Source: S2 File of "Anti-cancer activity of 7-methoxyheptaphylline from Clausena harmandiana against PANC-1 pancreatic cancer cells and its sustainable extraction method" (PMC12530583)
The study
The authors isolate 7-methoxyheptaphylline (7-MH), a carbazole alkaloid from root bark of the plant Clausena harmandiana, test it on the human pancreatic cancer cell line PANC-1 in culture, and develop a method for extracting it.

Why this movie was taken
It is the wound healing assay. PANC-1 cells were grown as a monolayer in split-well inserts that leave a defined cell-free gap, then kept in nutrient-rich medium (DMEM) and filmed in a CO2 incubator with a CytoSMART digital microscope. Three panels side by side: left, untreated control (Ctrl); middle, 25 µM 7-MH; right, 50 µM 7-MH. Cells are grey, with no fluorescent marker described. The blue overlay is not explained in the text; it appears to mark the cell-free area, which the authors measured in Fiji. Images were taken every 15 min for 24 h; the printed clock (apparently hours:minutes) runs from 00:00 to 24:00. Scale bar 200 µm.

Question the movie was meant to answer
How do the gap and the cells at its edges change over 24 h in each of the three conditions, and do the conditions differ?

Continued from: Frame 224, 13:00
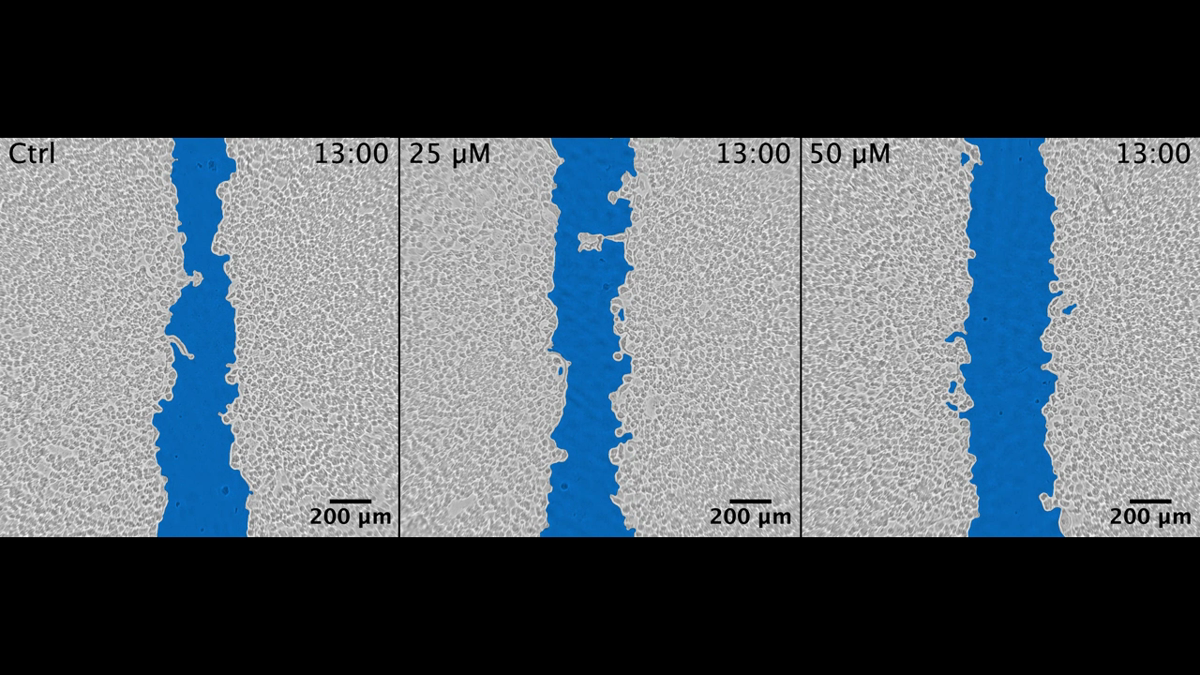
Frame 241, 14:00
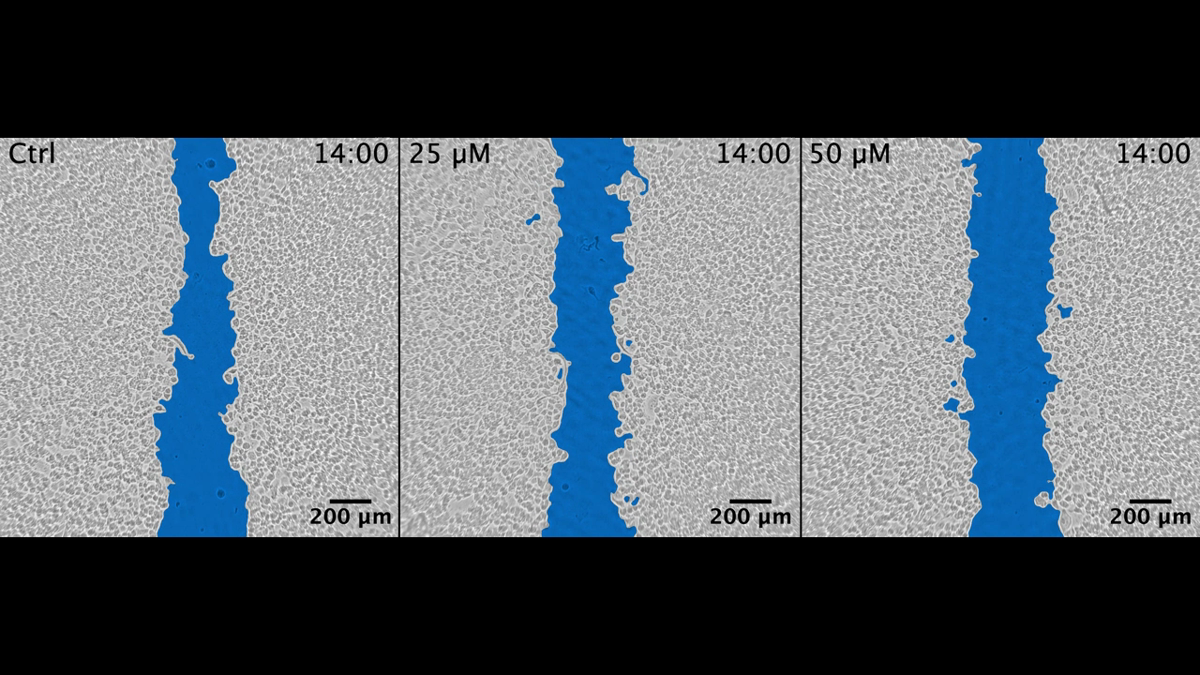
The control's leader cell loses its visible link to the sheet, but it does not snap back. The stretched head on its thin neck is still joined at 13:30; from 13:45 the neck is no longer outlined and the head stays where it was, a faint body just off a continuous margin. Its grip on the substrate has therefore held while the connection behind it has thinned or parted. The sheet does not need that link to keep going: the average gap falls from about 290 to 282 µm, as fast as before, and the narrowest point, now about 115 µm, lies higher up, opposite the right-hand lobe.

At 25 µM, the border cell's process lets go of the filament between 13:30 and 13:45. The filament stays in its new orientation, so the earlier pull was real, and a pale body beside it is probably the cell that had spread over it. Both are now counted as open space, so the marked area jumps without retreat. A pocket opens inside the left sheet from 13:15, and another widens behind the upper right border, perhaps as cells pull apart. The crawling single cell heads away from the right front.

At 50 µM, a left notch seals while the right pocket enlarges, and the gap still narrows slowly, to about 382 µm.

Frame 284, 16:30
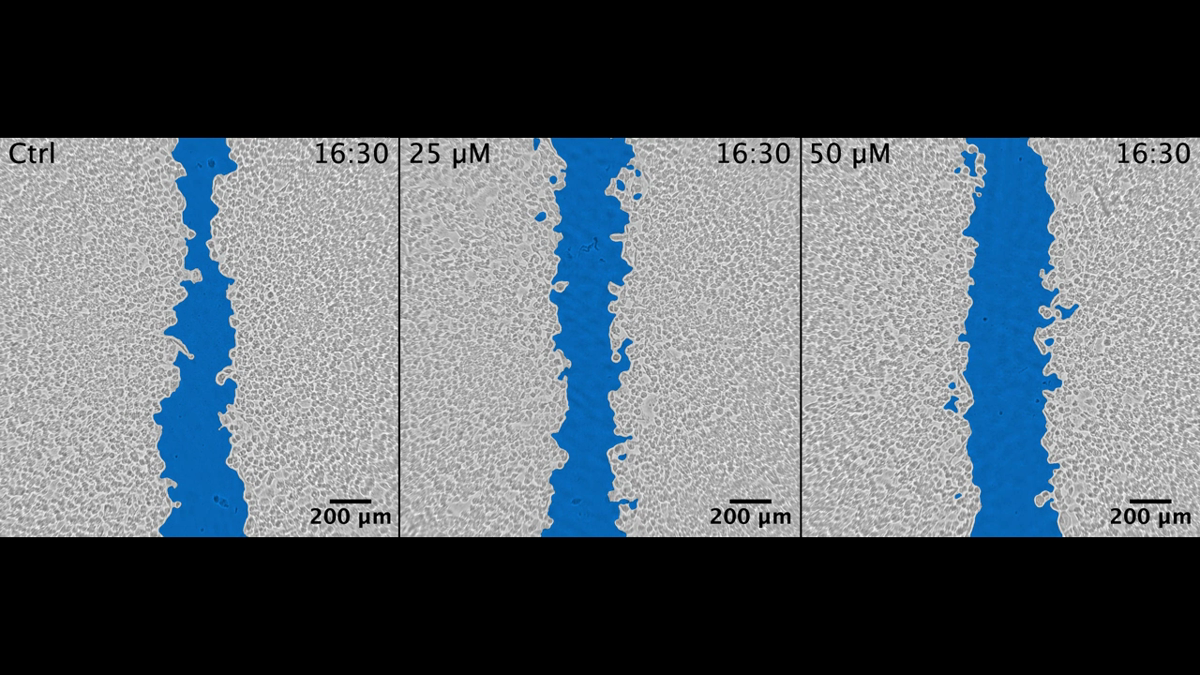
The control sheet closes steadily, at about 10 µm/h, and recovers its former leader. At 14:30 the head that had been left as a faint body is joined again at the same place, as a blunt knob on the left front. It persists but gains little, so the link was remade without restoring the lead. Joined cells higher up form a low lobe and narrow the gap there to about 80 µm, suggesting that the advance does not depend on one cell. The lower half still averages about 320 µm.

At 25 µM, the single cell that left the right front hours earlier finishes crossing and joins the left front by about 16:30. Since 08:45 it has travelled about 180 µm toward that front, by a winding path of roughly 450 µm, so a treated cell can still crawl at about 60 µm/h along its path. The rounded cell lower on the left also elongates and moves off. The sheets close at about 8 µm/h, while the upper right fringe becomes more perforated and the left pocket closes by 15:30.

At 50 µM, the border cells loosen and re-join while the gap narrows at only 4–6 µm/h. On the left, a pocket opens by 14:45, then an elongated cell seals it by 15:30. On the right, one pocket branches and a second opens by 16:00, leaving thin bridges. Tension or retraction could cause this; widespread detachment is absent.

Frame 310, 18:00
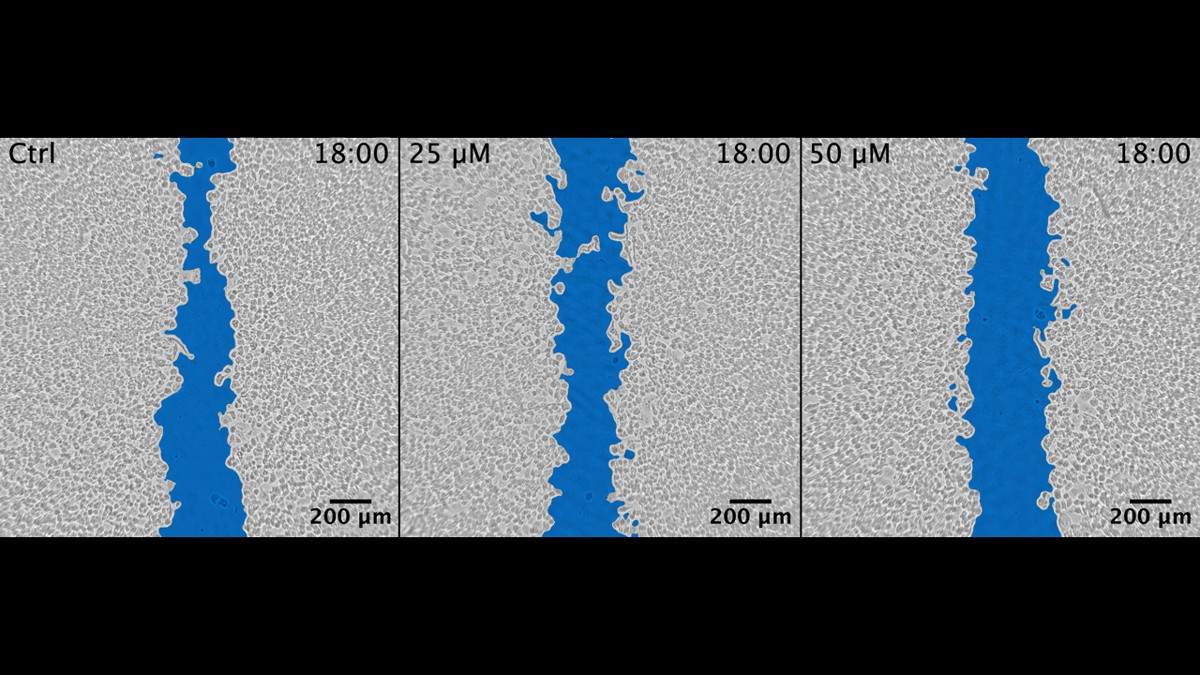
The treated borders are fraying into chains of weakly joined cells, while the control sheet goes on closing at about 9 µm/h. At 25 µM, a strand from the left front reaches the filament in the gap by 17:00 through the pale cell that had been moving from it toward that front. The filament itself hardly moves, so the sudden loss of marked area there is mostly not sheet advance. Border pockets open into the gap on both upper sides, leaving thin strands and hooked cell chains. On the right, a round cell hanging from such a chain loses its link by 18:00 and remains as a faint body. The sheet's average gap narrows only slightly, to about 284 µm.

At 50 µM, a small group of cells beside the right front is linked at 17:30 and stands as a faint, separate body by 17:45–18:00. The cells have lost contact rather than retreated, and the gap no longer narrows. Weak junctions, or contraction pulling cells apart, could explain both; death is not shown.

The control's narrowest gap falls to about 70 µm. Cells near its top extend and rearrange, mostly within a joined margin.

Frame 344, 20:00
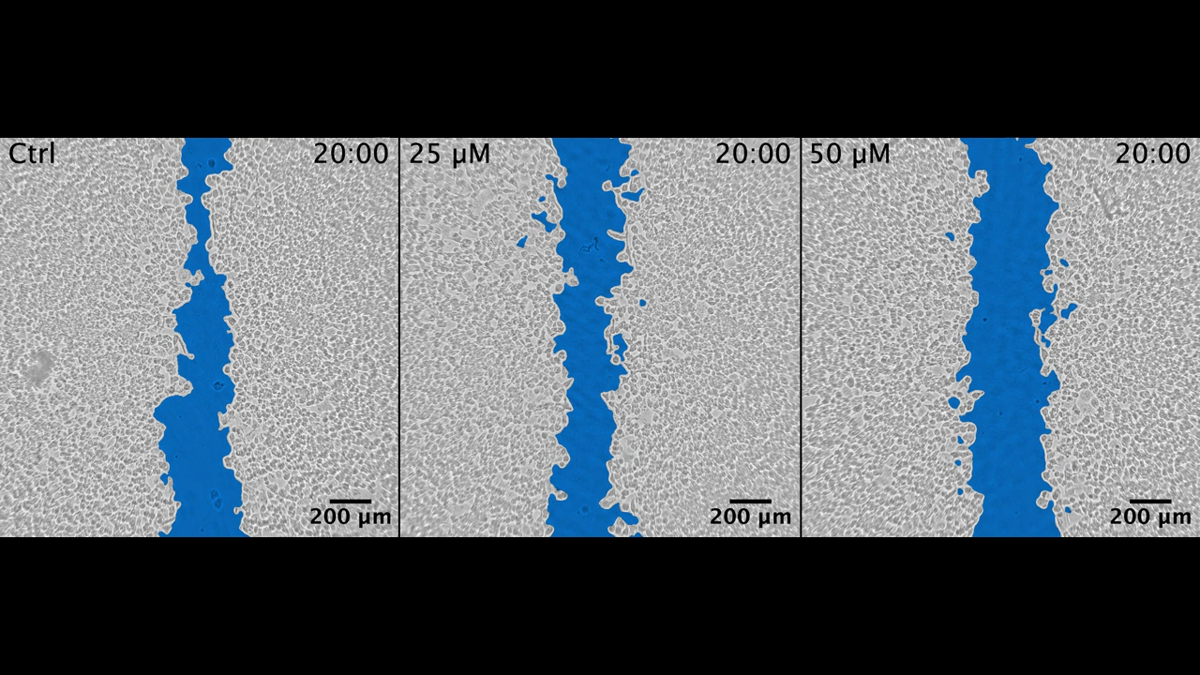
The control sheet keeps closing at an unchanged 9 µm/h or so, most visibly where it was already narrowest. Along its upper left front, cells that had stood out singly are joined by their neighbours into a fuller margin, mostly after 19:00, and the opposite margin moves in slightly. The sheets now face each other across roughly 50–70 µm. The blunt knob below turns forked but gains little, so followers filling in matter more than its tip.

The control also sheds a cell: a round one hanging by a thin stalk from the right front loses contact between 18:30 and 19:00 and stays put as a faint body. Such separation is therefore not specific to 7-MH, though border pockets remain commoner in treated sheets.

At 25 µM, the strand from the left front lets go of the filament by 18:15, again without sheet retreat. The gap narrows from about 284 to 264 µm, though part of that is pockets becoming enclosed behind the border. At 50 µM, the separated cells on the right stay apart until about 20:00, when they are briefly outlined as part of a chain. The treated fronts keep opening and sealing pockets, consistent with unstable cohesion; the 50 µM gap loses only about 10 µm, again partly by enclosing pockets.

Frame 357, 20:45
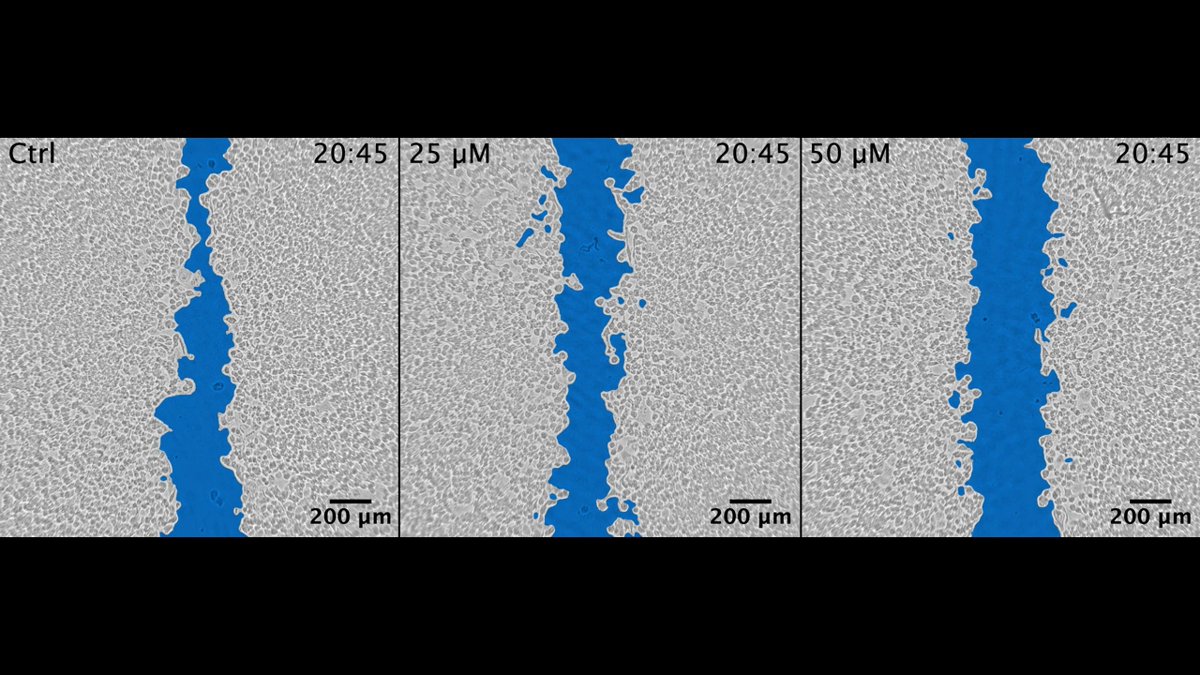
The control sheet keeps closing at its narrowest point, where joined cells on the left and a bulging border cell on the right now face each other across roughly 40 µm, close to a cell diameter or two, but have not touched. Below, border cells at the blunt knob send out a thin spike and a second process by 20:30. By 20:45 the spike has gone, while the knob is broader and the notch beneath it is partly filled. Unlike earlier fruitless probing, this brief protrusion leaves a small gain, probably because neighbours spread and joined in. The lower gap scarcely changes.

At 50 µM, the re-joined chain on the right comes apart again by 20:15, leaving faint bodies in place and opening its pocket, so that contact was short-lived. At 25 µM, a cell loop on the right opens into a hanging chain by 20:15, and pockets in the upper left lengthen by 20:45. These cells probably hold one another weakly or are pulled apart by contraction. Neither treated front advances.

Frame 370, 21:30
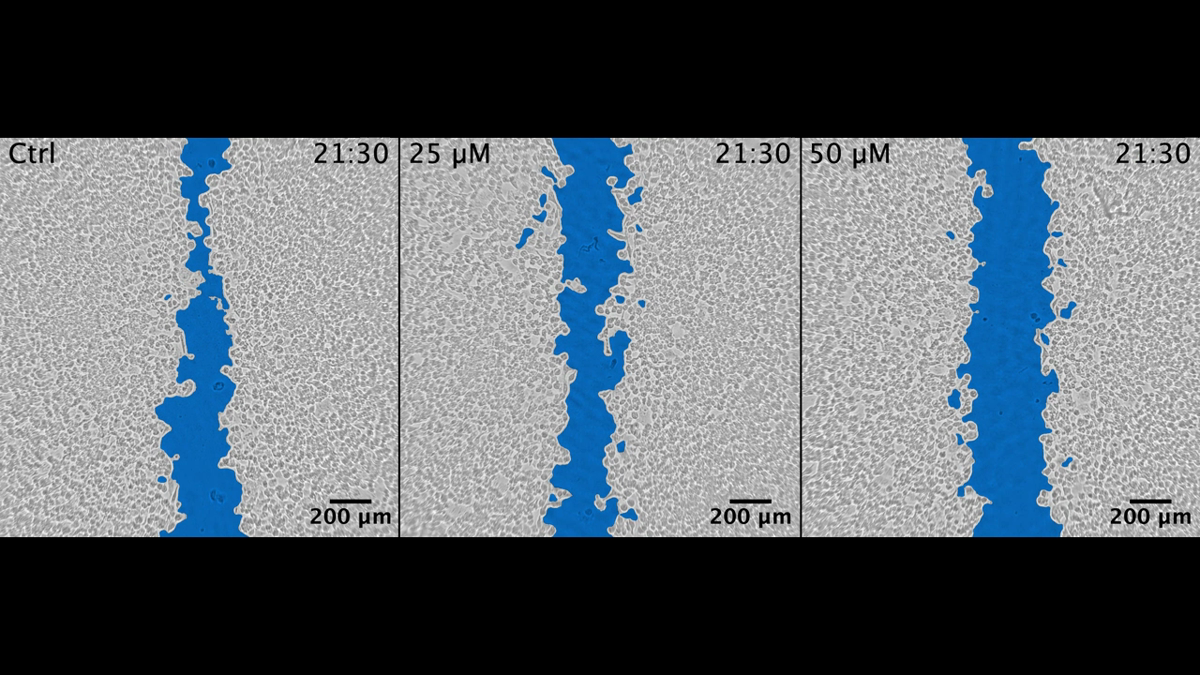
The control sheets are probing across the narrowed gap from both sides but have not joined. Below the narrowest stretch, a right border cell sends out a branched process between 21:00 and 21:15. By 21:30 it remains as a hooked stub with a separate fragment beyond it, perhaps a thin, poorly outlined extension. On the upper left, a border cell rounds into a small head by 21:30 while a notch opens beneath it. The sheets stay roughly 40 µm apart there, so at the narrowest point this is mostly reshaping. Elsewhere the margins still move in, and the average gap falls from about 213 to 204 µm.

The control's shed round cell regains a link to the right front at 21:00 and loses it by 21:15 without moving much. Its separation was therefore not final, and probably reflects a thin, unstable contact.

At 25 µM, cells enclose some upper right pockets that had been open to the gap, while the hanging chain persists. That enclosure accounts for part of a small drop in the gap to about 256 µm. At 50 µM, small groups on the right keep changing their links, and the gap stays near 358 µm.

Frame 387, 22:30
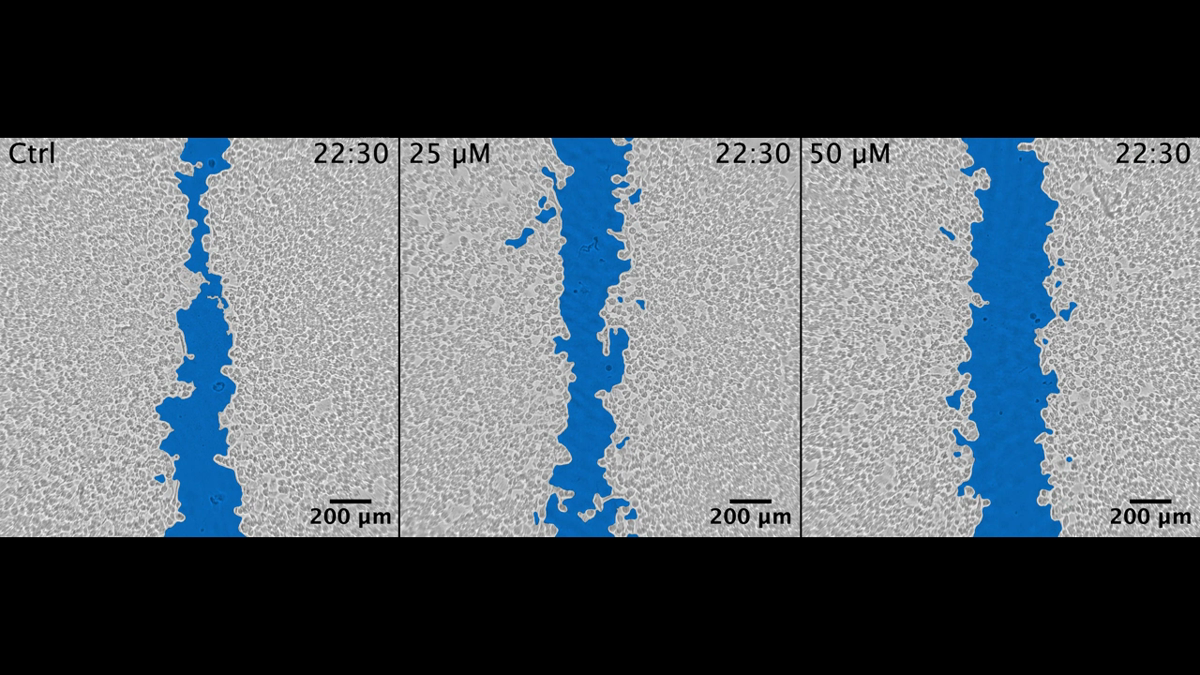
The control sheets nearly meet, but the approach does not hold. In the narrowest stretch, a right border cell pushes a rounded knob almost to the opposite margin at 22:15, then draws most of it back by 22:30. Any contact was too brief to form a visible bridge, so perhaps the protrusion had not gripped the substrate or built junctions. Just below, the branched process shortens, breaks up and reforms, and lower on the right a border cell holds a short extension from about 22:00. These cells remain motile, but overall closure scarcely advances.

At 25 µM, an elongated left border cell loses its link by 21:45 and is no longer outlined by 22:00. Right border cells fill a ring-shaped opening, while the upper left pocket lengthens inward. Near the lower end, hooked cell chains become separated from the front by 22:15–22:30, again suggesting fragile cohesion.

At 50 µM, cells on the right are outlined as a connected chain from 21:45 to 22:15, then lose it by 22:30; a left pocket also opens. Neither treated gap clearly closes.

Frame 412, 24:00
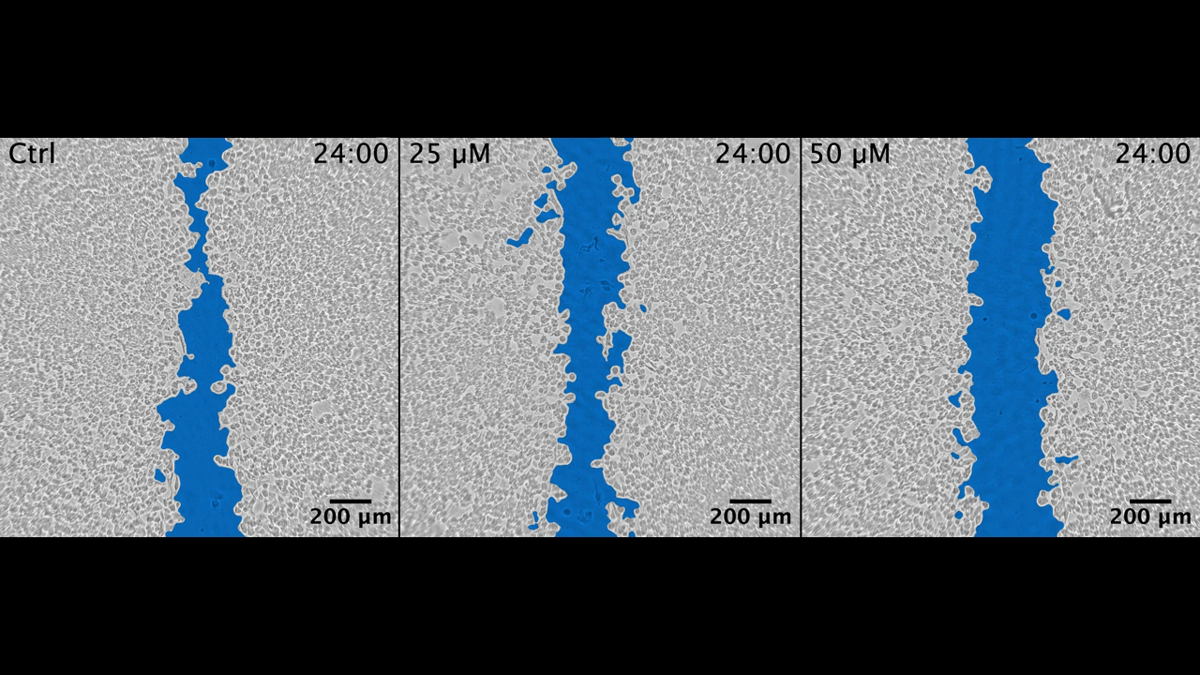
The control sheets end the day still unjoined. The branched process below the narrowest stretch withdraws by 23:00; thin filaments that briefly appear there build no lasting bridge, and about 30–40 µm remains open. Lower down, the shed round cell is outlined again by 23:30 and stays joined to a border cell's knob, so it can evidently still make contact. Little net closure follows, about 4 µm/h, perhaps because the last protrusions are not stabilised, or because the sheet is tiring or crowded.

At 25 µM, the separated chains near the lower end lose their outline by 23:30 but remain in the gap as faint bodies, some of them elongated, while upper right border cells part into strands. At 50 µM, cells fill a small left pocket, but others open on the right. Neither treated sheet closes further.

The gaps now average about 195 µm in control, 260 µm at 25 µM and 355 µm at 50 µM. The control is the most uneven, from 30–40 µm to somewhat over 300 µm, and its lower half, about 260 µm, lags the lower half at 25 µM, about 240 µm. Suppression is clearest at 50 µM, perhaps through weaker traction or cohesion, though reduced division or viability remains possible.

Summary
PANC-1 sheets close a gap when border cells grip the substrate and pull forward while junctions keep their neighbours in step. This is known from other epithelia; here only cell outlines are visible. The gaps began at about 489 µm (control), 463 µm (25 µM) and 491 µm (50 µM). All three crept in from the start. The control then sped up to about 23 µm/h around 04:00–05:30, slowed to about 9–10 µm/h, and flattened only after about 21:30, without a pause. A leader-like cell sharpened its upper left front by 07:30, lost its visible link at 13:45 but stayed in place, and was joined again at 14:30, while the sheet kept closing, to 30–40 µm at the narrowest point. At 25 µM the sheet was slower for the first 7 h, nearly matched the control until 14:00, then fell behind and stopped by about 22:00. At 50 µM it closed at about 8 µm/h until 14:00, then slowed almost to a stop by about 17:00. Treated borders increasingly opened pockets and formed chains, but no widespread detachment appeared.

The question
Partly. The conditions differ, most clearly control from 50 µM. At 24:00 the average gap is about 194 µm in control, 259 µm at 25 µM and 356 µm at 50 µM, closures of about 60, 44 and 28%. The losses were 123, 78 and 55 µm by 07:00; 84, 72 and 54 µm from 07:00 to 14:00; and 88, 53 and 26 µm after that. In the first 5 h, cells within about 120 µm of the edge moved gapward more than twice as fast in control as at either dose. The 25 µM difference is less secure: its lower half ends slightly narrower than the control's, it began narrower, and the marked area counts isolated cells and pockets as open space. One field per condition cannot show reproducibility, nor separate weaker migration from reduced division or viability. 7-MH reduces viability of lung cancer cells within 24 h (PMC13256403), yet was inactive on two other lines (PMC6767265). In the paper's companion movie, sparse cells at 10 µM lose their processes and round up within about 6 h, while control cells stay spread; the dense sheets here show nothing so general at 50 µM, perhaps because density or medium protects them.

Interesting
First, at 25 µM single cells still crawl. One pulled free of the right front at 06:30, briefly relinked at 08:00, left by 08:45, and joined the opposite sheet by about 16:30, about 180 µm net along a path of roughly 450 µm. Another border cell turned a filament it gripped. 7-MH may therefore disturb cohesion or coordination more than crawling at this dose. The events are sure, the reading a guess from few cells, and the control also sheds a cell. Test with E-cadherin and paxillin staining, traction microscopy, and single-cell tracking at each dose.

Second, at 50 µM about 110 of 135 µm of closure comes before 14:00. A delayed effect, such as loss of division or gradual stress, could explain the plateau. Confidence is moderate, from one field. Test with replicate gap curves, nuclear tracking, a death dye, mitomycin C and drug washout.

Third, control closure holds its pace while the leader-like cell is unlinked (13:45–14:15), and joined followers later narrow the gap. In other epithelia, followers pull on and select leaders, and a leader's territory is limited (PMC6110746), so this leader may be dispensable. The sequence is sure, its cause uncertain. Test by laser-ablating leaders or followers, with and without α-catenin knockdown.

